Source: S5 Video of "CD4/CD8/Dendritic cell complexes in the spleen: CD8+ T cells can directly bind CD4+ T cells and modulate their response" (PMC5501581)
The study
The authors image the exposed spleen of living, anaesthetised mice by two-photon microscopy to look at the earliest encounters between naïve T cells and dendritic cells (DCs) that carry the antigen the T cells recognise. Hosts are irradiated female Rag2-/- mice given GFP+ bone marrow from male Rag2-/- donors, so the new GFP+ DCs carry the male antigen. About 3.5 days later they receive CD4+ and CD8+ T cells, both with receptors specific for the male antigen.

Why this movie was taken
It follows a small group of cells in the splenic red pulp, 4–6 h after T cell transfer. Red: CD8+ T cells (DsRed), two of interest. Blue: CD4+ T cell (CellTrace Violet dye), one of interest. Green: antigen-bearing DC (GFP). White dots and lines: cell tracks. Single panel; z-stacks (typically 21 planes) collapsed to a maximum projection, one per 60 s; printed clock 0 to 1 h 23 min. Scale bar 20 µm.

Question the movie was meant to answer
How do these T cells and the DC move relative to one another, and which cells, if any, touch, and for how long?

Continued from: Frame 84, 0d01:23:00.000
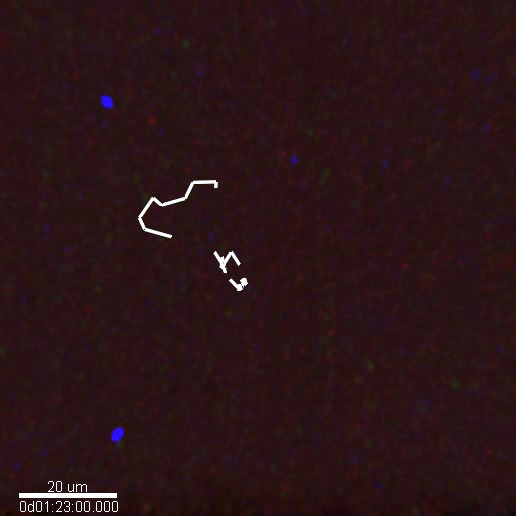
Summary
In the splenic red pulp, an antigen-bearing GFP+ DC holds one CD8+ T cell for about 50 min, and T cells later cluster beside it. From 0 to about 50 min the first CD8+ cell stays against the DC, moving mainly with tissue drift. It begins beside the waist and, as the DC shortens from about 44 to 34 µm, ends up in a cleft at the DC's upper end. DC arms repeatedly enclose and expose it (enclosed 21–23 min, open cup 25–26 min, reclosed 48 min). Receptor and integrin adhesion probably hold the pair.

The CD4+ cell crawls past the DC and wanders 10–15 µm away. The second CD8+ cell approaches from 24 min, turns aside about 9 µm short, and reaches the CD4+ cell at 48 min. By 52 min the first CD8+ cell has left the cleft and meets the CD4+ cell. They stay in apparent contact to 81 min, apart from one motion-smeared stack at 60 min. From 68 min the DC extends processes back to this pair, touching or nearly touching both, and overlaps the CD8+ cell from 78 min. The imaged region is lost from 82 min.

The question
Partly answered. The DC reshapes but shifts only about 5–6 µm against its surroundings, the first CD8+ cell moves little relative to it, and the CD4+ and second CD8+ cells crawl intermittently. The first CD8+ cell and DC touch or overlap from before the movie starts until about 50 min (0, 10 and 28 min frames), lie 2–4 µm apart from 52 to 67 min, come within 1–2 µm from 68 min, and overlap again from 78 min. The CD4+ cell appears to touch the first CD8+ cell at about 51–59 and 61–81 min, and the DC intermittently from about 68 min. The second CD8+ cell meets the CD4+ cell repeatedly from 48 min and comes within about 2 µm of a DC process at 70 min, but never visibly touches the DC. Projection leaves every contact unproven in depth, and both the start and end of the sequence are missing.

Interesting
1. The DC reshapes its grip within minutes, and the CD8+ cell exits as one arm withdraws (48–52 min). DC processes may regulate how long contact lasts. The remodelling is clear, but its role is uncertain, since the cell also stayed through an earlier withdrawal at 31 min. Faster three-dimensional imaging with membrane and actin reporters, and DC-specific actin disruption, could test it.

2. The first CD8+ cell stays nearly still after release, while the CD4+ cell leans away and returns to it. It may retain antigen signalling and attract the CD4+ cell, perhaps through chemokine. The stillness is fairly clear, but the cause is a guess from single cells: elsewhere most red-pulp T cells are rounded and immotile (PMC7237890), and in the study's own antigen-free movie, taken at 24 h, CD4+ and CD8+ T cells also cluster and slide over one another. Calcium imaging, antigen-negative DCs and chemokine-receptor blockade could test it.

3. The DC, rather than the T cells, closes the gap at 68–72 min. DCs may actively assemble three-cell contacts that allow CD4+ help. I am moderately sure of the extension, but not of its purpose. CD40L blockade with DC activation reporters, and comparison with T cells of irrelevant specificity, could test it.

